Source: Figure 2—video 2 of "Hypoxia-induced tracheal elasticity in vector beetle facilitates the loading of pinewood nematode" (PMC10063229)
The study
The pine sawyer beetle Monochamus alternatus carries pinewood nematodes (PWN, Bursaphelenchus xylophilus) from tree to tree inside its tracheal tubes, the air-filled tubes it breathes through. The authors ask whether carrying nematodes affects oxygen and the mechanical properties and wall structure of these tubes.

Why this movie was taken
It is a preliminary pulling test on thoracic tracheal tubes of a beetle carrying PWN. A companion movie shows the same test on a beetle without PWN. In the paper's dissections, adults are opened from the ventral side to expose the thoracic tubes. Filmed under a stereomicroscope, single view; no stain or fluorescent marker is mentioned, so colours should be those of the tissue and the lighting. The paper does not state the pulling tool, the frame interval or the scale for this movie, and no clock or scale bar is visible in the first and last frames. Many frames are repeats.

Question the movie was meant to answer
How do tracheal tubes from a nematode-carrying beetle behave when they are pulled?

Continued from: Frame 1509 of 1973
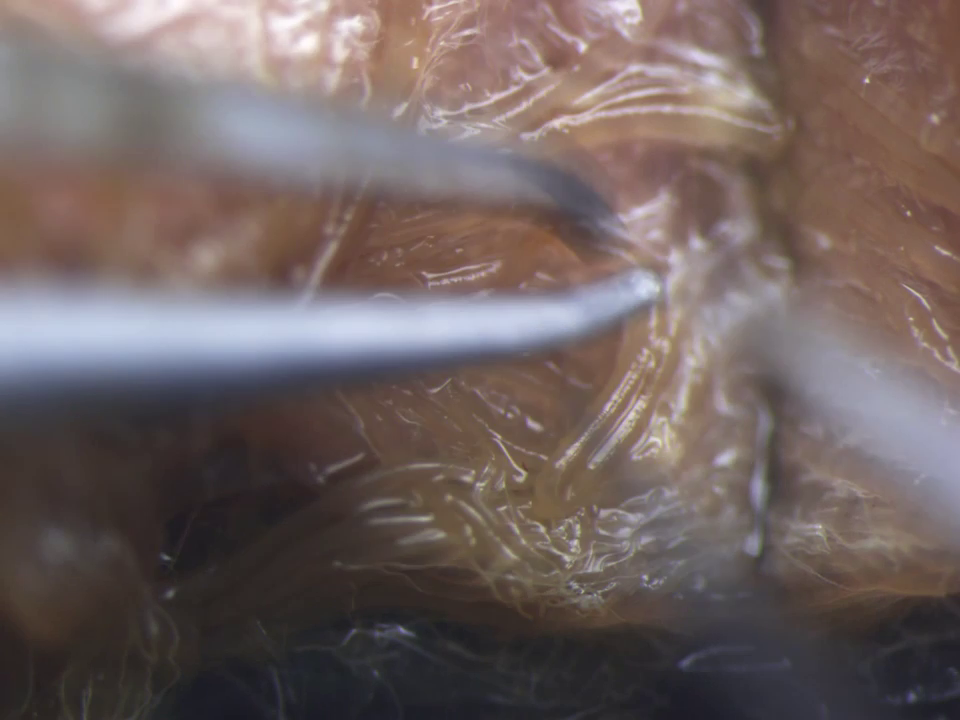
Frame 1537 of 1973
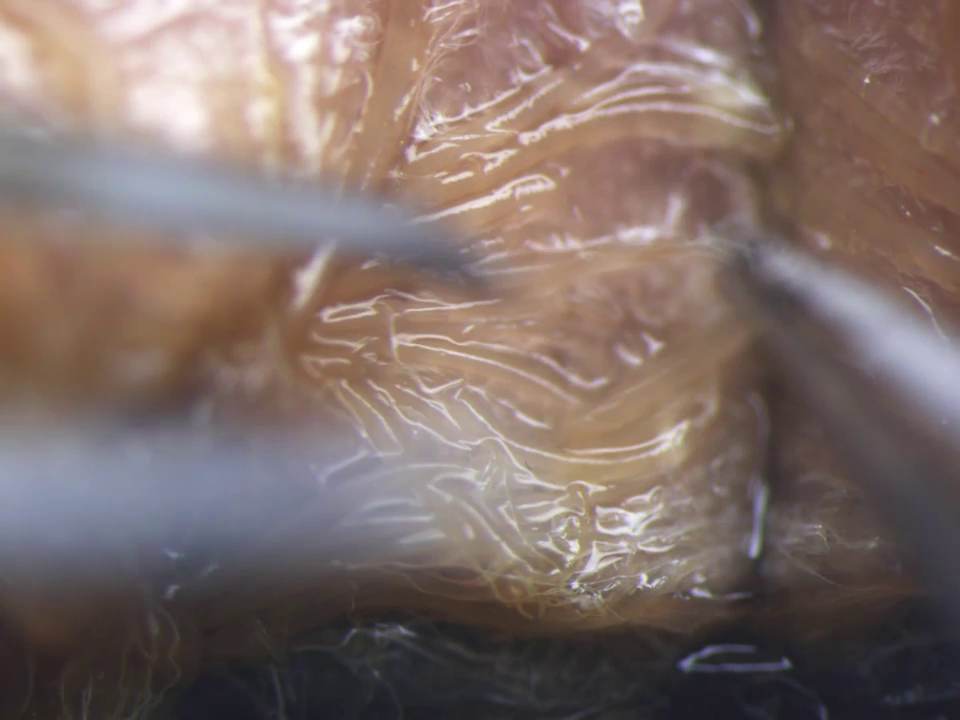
The folded band is taken up by the forceps reaching across the midline, which grip it near its bend while the lateral pair backs off. Its smooth arch becomes an angle at the tips: one limb runs nearly straight toward the fan's lateral side, and the other slants back toward the posterior tubes. The band was therefore pliable and lightly held, probably by fluid. The straight lateral limb shows that its lateral attachment still carries load.

The beaded glints fade as the band is drawn out. Tension smoothing a wrinkled wall would do this, whereas taenidia would more likely spread than vanish, though shading by the tool could hide either.

The lateral pair hovers, open, over the lateral limb, perhaps to hold it for a two-ended pull. A soft tracheal tube that unfolds without cracking would look like this, but no break, lumen or worm is visible, and how far the wall itself has stretched cannot yet be told.

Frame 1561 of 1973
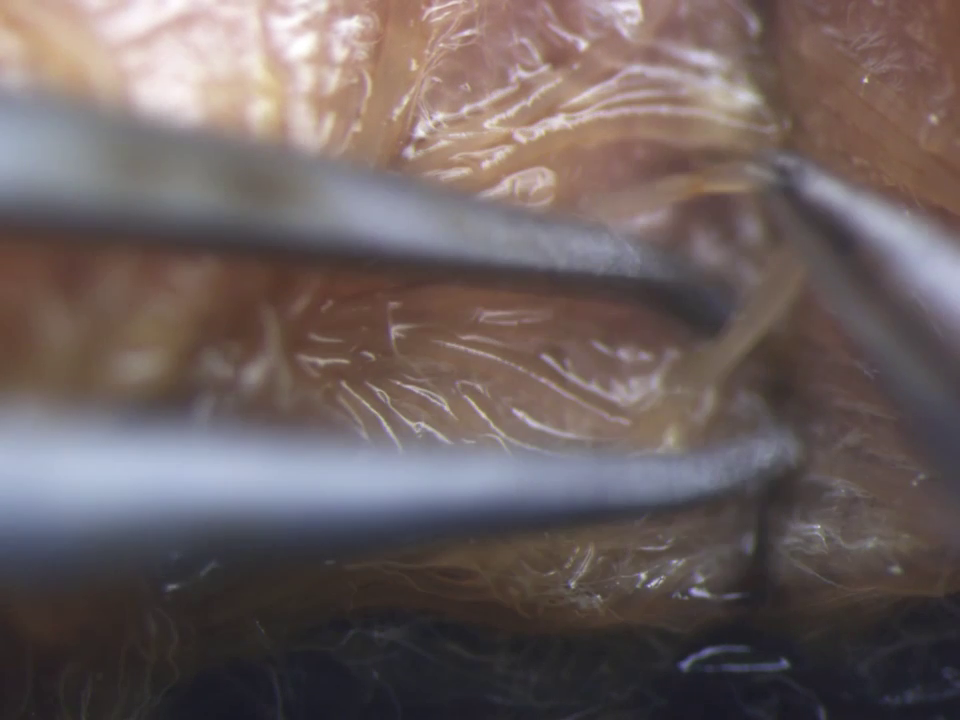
The folded band is now lifted clear of its neighbours and straightens as the forceps across the midline draw its bend anteriorly. Its posterior limb becomes a pale, smooth cord of fairly even width, running from the tips to a glistening clump on the posterior tubes. A limb that straightens like this is probably anchored at its far end; fluid alone seems too weak, so torn connective tissue, entanglement or an intact attachment could provide the hold. The lateral limb swings anteriorly with the tips and is partly hidden, but its pigmented spot has moved far toward the midline, so this limb too is being stretched or drawn out of the fan.

The lateral pair advances to the midline with its tips open on either side of the cord's base, probably to grip it for a two-ended pull. The even width and smooth outline are what a trachea should show, as the tubes in the nematode-free companion do, although this one lacks their silvery, air-filled look and no taenidia are resolved. Nothing visibly parts. The tube bends and lifts without cracking, but the force is unknown, so wall strength and any nematode effect cannot yet be judged.

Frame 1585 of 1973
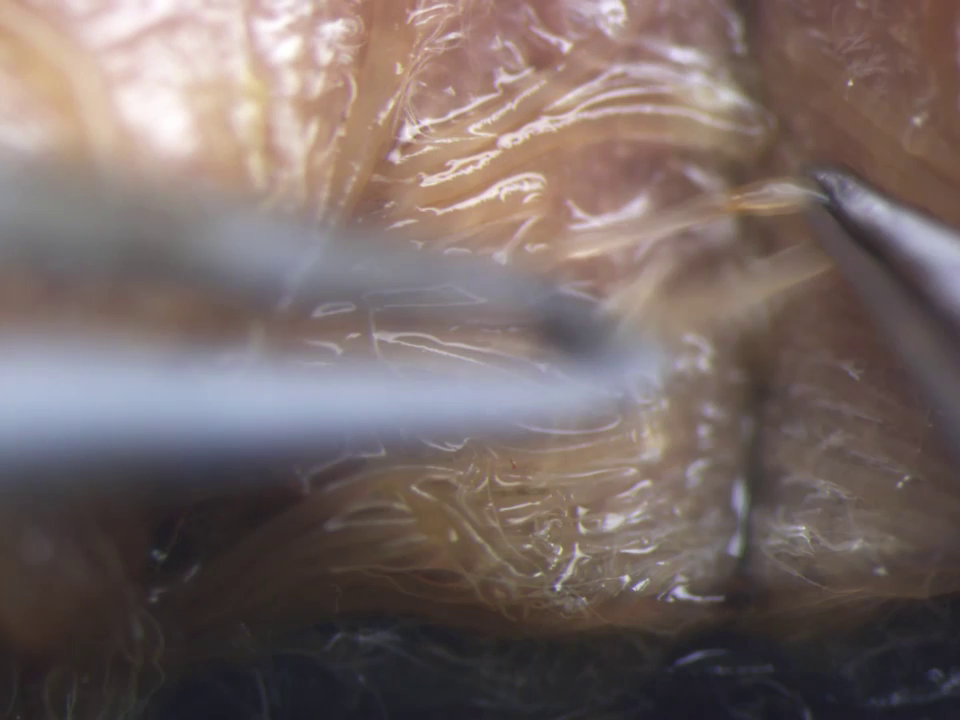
The band is now pulled from two ends. The lateral forceps close on the base of its posterior limb at the midline, pause, then lift and draw it laterally while the other pair keeps its hold. The limb swings from a posterior course to a nearly transverse one between the tools and stays continuous. Its far end no longer reaches the glistening clump on the posterior tubes, so that hold probably peeled off or tore. The tubes beneath stay in place, which suggests a weak link of connective tissue or entanglement.

Near the lateral forceps the limb looks wide and frayed, though it is lifted out of focus. The other limb, visible again, runs from the far tips through the pigmented spot and pales toward the fan. Near the tips it shows two or more lines side by side. These may be the edges of one tube, or several tubes pulled together; the companion's tubes fork and run in parallel, so spreading lines do not argue against tracheae.

The strand survives a pull from both ends without a visible break, but no lumen or taenidia appear and the force is unknown.

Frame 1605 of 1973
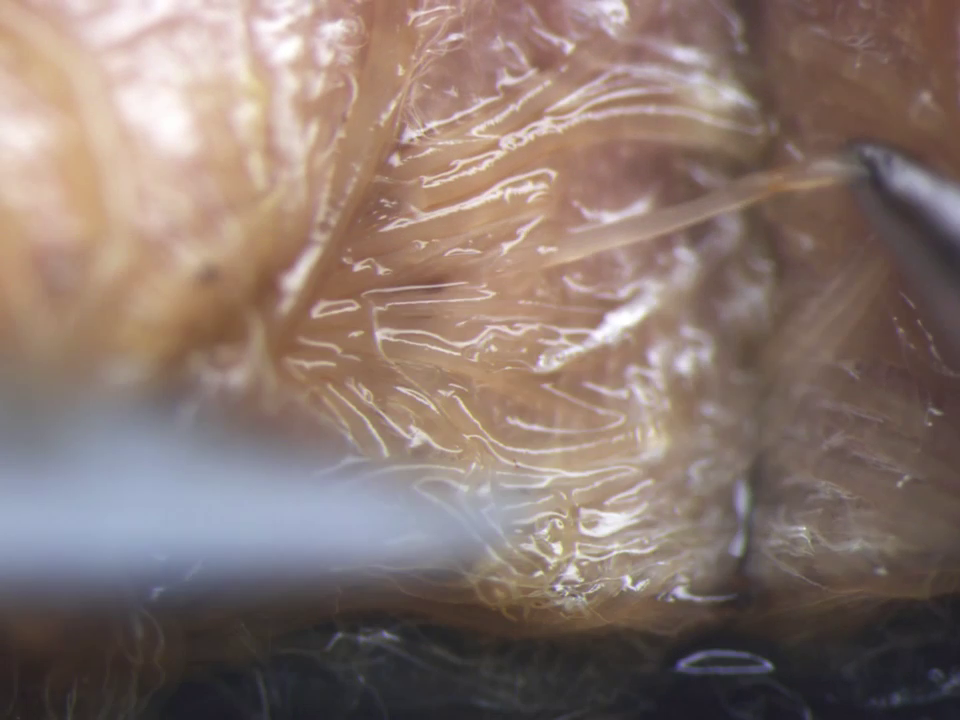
The pull now falls on one limb of the band, and that limb holds. Between the two tools, the posterior limb goes from fairly straight to narrow and curved, so it has lost most of its tension. It then slips from the lateral forceps, and a blurred strand, probably this limb, swings posteriorly beside the other pair while the lateral pair withdraws.

The lateral limb straightens as the far tips draw it across the midline, and it stays continuous with the fan. The pigmented spot on it now lies about 1.9 times as far from the fan's lateral root as when the band lay folded, while the root itself has hardly moved. Much of this is probably extension of the tube, because the same marked point is followed and slip at the grip therefore does not matter. Slack hidden in the fan, or peeling of the tube from its neighbours, could supply part of it, and the spot may be an area rather than a point.

The limb's smooth, even course fits a trachea drawn out well beyond its resting length without a visible break. Whether it springs back awaits release, and without a measured force the extension cannot be turned into stiffness.

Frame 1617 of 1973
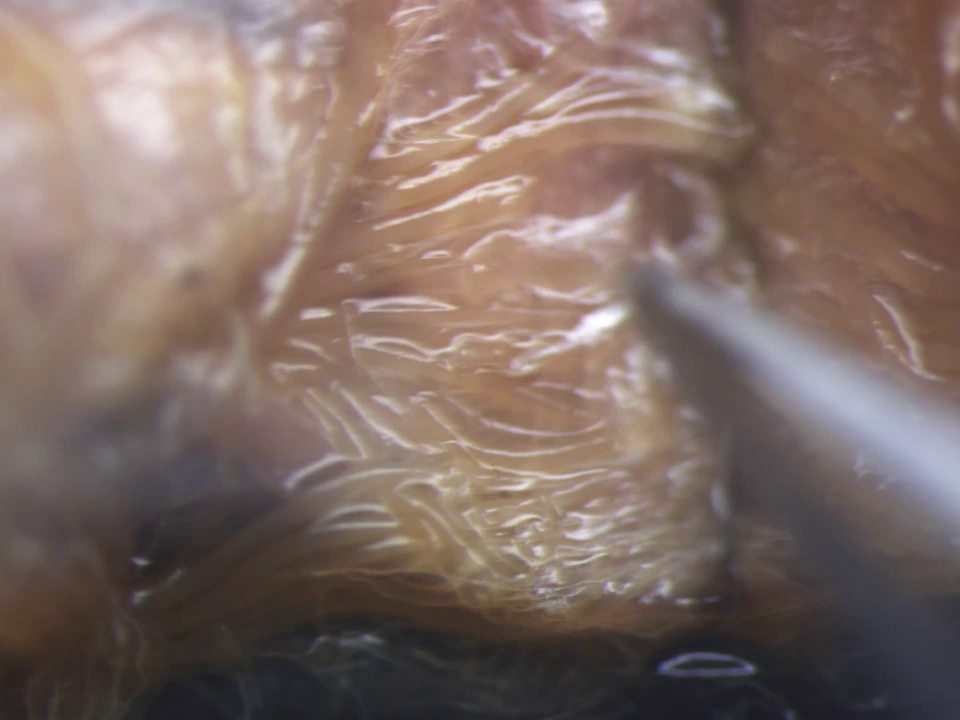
The lateral limb goes from loaded to slack because the forceps holding it come back. It first keeps its straight course from the fan to the tips beyond the midline with no visible creep, while the posterior limb trails from the same tips and swings as the lateral forceps leave. Then, within a step too brief to follow, the tips are back at the medial edge of the window and no cord crosses the midline. With its grip returned, the tube would slacken even if it were wholly intact, so this change is no evidence of a break. The whole thorax also shifts slightly laterally, as expected when a medial pull is removed.

The relaxed tube cannot be traced with confidence: a glistening band beside the tips, in the window, may be part of it. The pigmented spot is hidden as well, so how far the tube shortened cannot be measured here.

The tube thus bore the held extension without visible parting while it was in view. Elastic recoil, buckling of a slack tube and folding under the tips would all look alike once the load is off, and neither lumen nor taenidia appear.

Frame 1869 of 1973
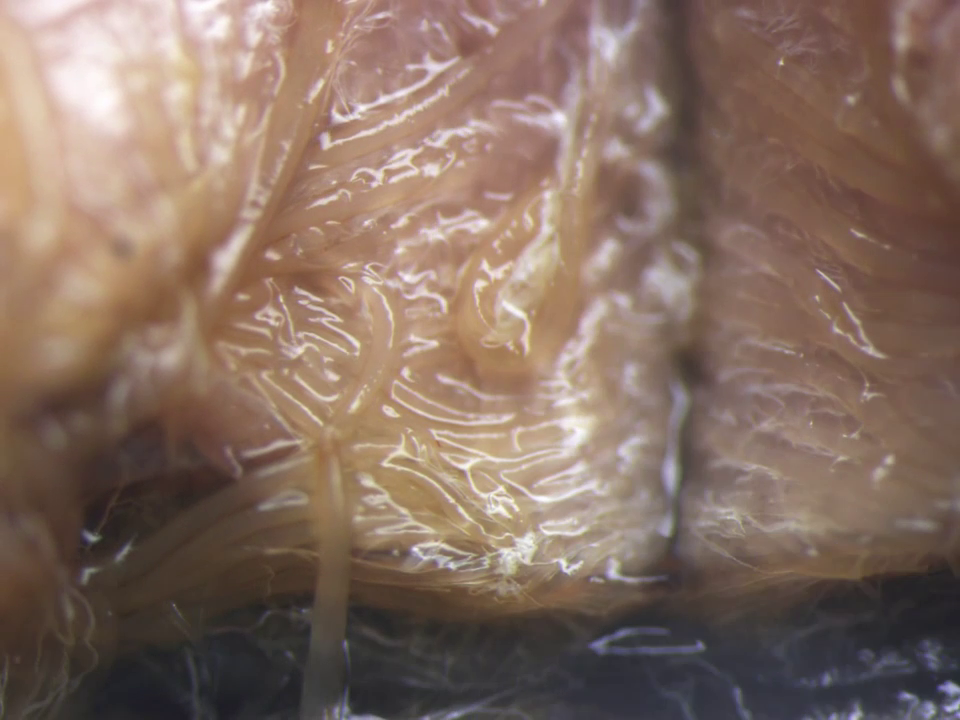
One tube now takes repeated two-ended pulls intact, and another is then torn out. Held at both ends across the midline, the first draws straight while the thorax barely moves, so most of the force falls on it. It is let go laterally and bows, is gripped again over a short gap, and then spans the tools once more at about its earlier length. It next leaves the far forceps, and its end is carried to the lateral side. Soon it lies draped over the midline as a smooth, even-width cord, sharply kinked at its pigmented spot, so it has slipped free rather than snapped. That spot is now nearer the fan's root than at full stretch, which suggests partial recoil, though slack contributes.

The cord is carried posteriorly and left over the cut edge, with the kink among the lateral tubes. Its round outline and single lengthwise highlight are those of a tube, very probably a trachea, that buckles without cracking.

The forceps then take the tube arching to the midline anteriorly and draw it taut with its web. Its lateral connection is lost abruptly; it swings on its medial attachment and is dropped as a looped, slack fold in the window. Carrier tubes can therefore break or tear loose, and they do so softly, without the square, stiff stubs of the nematode-free companion.

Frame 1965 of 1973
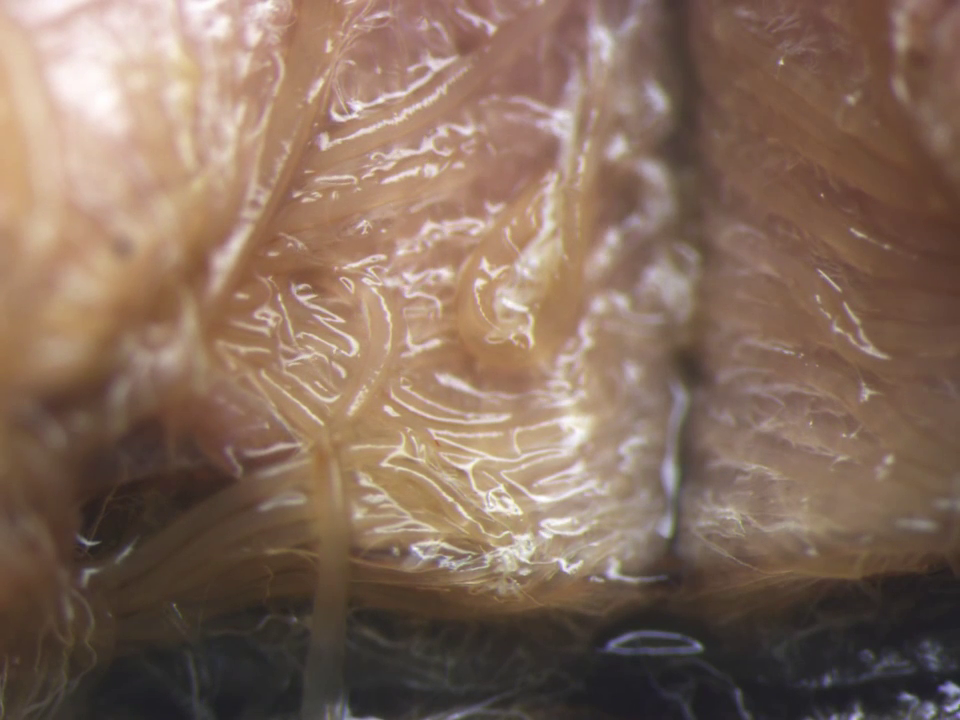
The tissue is at rest with the forceps gone and does not visibly move. The looped fold stays slack in the window, hanging from its medial attachment, and the smooth cord keeps its kink among the lateral tubes and its course over the posterior cut edge, neither curling nor drawing back. Any fast elastic recoil therefore ended before this rest. Slower recoil could be blocked by fluid adhesion or by an unseen hold on the cord's far end, so its lasting position does not prove permanent stretch. Small changes in the glints on the lateral tubes probably reflect the surface fluid settling.

The cord's even width, smooth outline and sharp buckle fit a soft tracheal tube, although no taenidia, lumen or worms are resolved. This carrier's tissue thus shows that a pliable tube survived repeated pulls without a visible break, while others gave way. The nematode-free companion ends differently, with many stiff, square-ended stubs still projecting from their trunk. The contrast fits tubes made softer and tougher in the carrier. But each movie is one hand-pulled animal, the carrier's tubes have lost their silvery look, and linking the change to nematodes would need measured force and extension in replicate beetles.

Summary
In insects generally, tracheae carry air to flight muscle through cuticle-lined tubes braced by spiral taenidia. Here forceps repeatedly load the fan of tubes in the opened thorax of a nematode-carrying beetle. The nematode-free companion shows the same fan clearly as forking tracheae over pink muscle, so these strands are very probably tracheae too, although wet and translucent rather than silvery. From frame 1 to 249 a tube straightens from slack to taut. By 345 and 441 two tubes have parted, while a filmy web stretches and then slackens. From 625 to 1125, further tubes keep their lateral hold but loosen medially, with limited return after release. By 1377 one band lies folded over its neighbours without springing straight. Two forceps then draw it out (1537–1605), until a pigmented spot on it lies about 1.9 times as far from the fan's root as before; it slackens when the grip comes back (1617). By 1869 it has been pulled between two tools again, slipped free intact and been left as a kinked cord, and an anterior tube has lost its lateral connection. By 1965 the tissue is at rest, with a looped fold and the cord lying slack.

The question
The carrier's tubes behave as soft, pliable tubes: they straighten, fold, kink and take repeated pulls, often without a visible break (873, 1125, 1585, 1869). They are not unbreakable, because three lose their lateral connections (345, 441, 1869), the first probably partway along its length. In the nematode-free companion, pulls repeatedly snap the tubes and leave stiff, square-ended stubs; none is seen here. This contrast fits tougher, more extensible walls in the carrier. It is not proof: each movie shows one animal, force is unmeasured, tubes can slide through the forceps, and loss of air or wetting could also soften these tubes. No lumen, worm or clear taenidium is resolved.

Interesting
1. A pigmented spot on one tube works as a natural marker. Its distance from the fan's root rises about 1.9-fold at full pull (1605) and is about 1.4-fold when the tube later lies draped, in the pulls leading to 1869. This suggests large extension with partial recoil; confidence is moderate, because slack hidden in the fan and peeling could contribute. Marked tubes on a force gauge would settle it.

2. The ends differ: square, stiff stubs in the companion, soft flaps and folds here (345, 1869). The difference is fairly sure; the cause is not. Altered wall structure, loss of air or worm contents, wetting and tube calibre are all possible. Matched tubes, with and without worms, all filled with saline and then sectioned, would separate these.

3. Fine serrated glints edge the folded band (1377) and other tubes, some before any pulling (frame 1), and on the band they fade when it is drawn out (1537). They could be taenidia or wrinkling of a slack, wet wall; confidence is low. Electron microscopy of the same tube, slack and stretched, would decide.

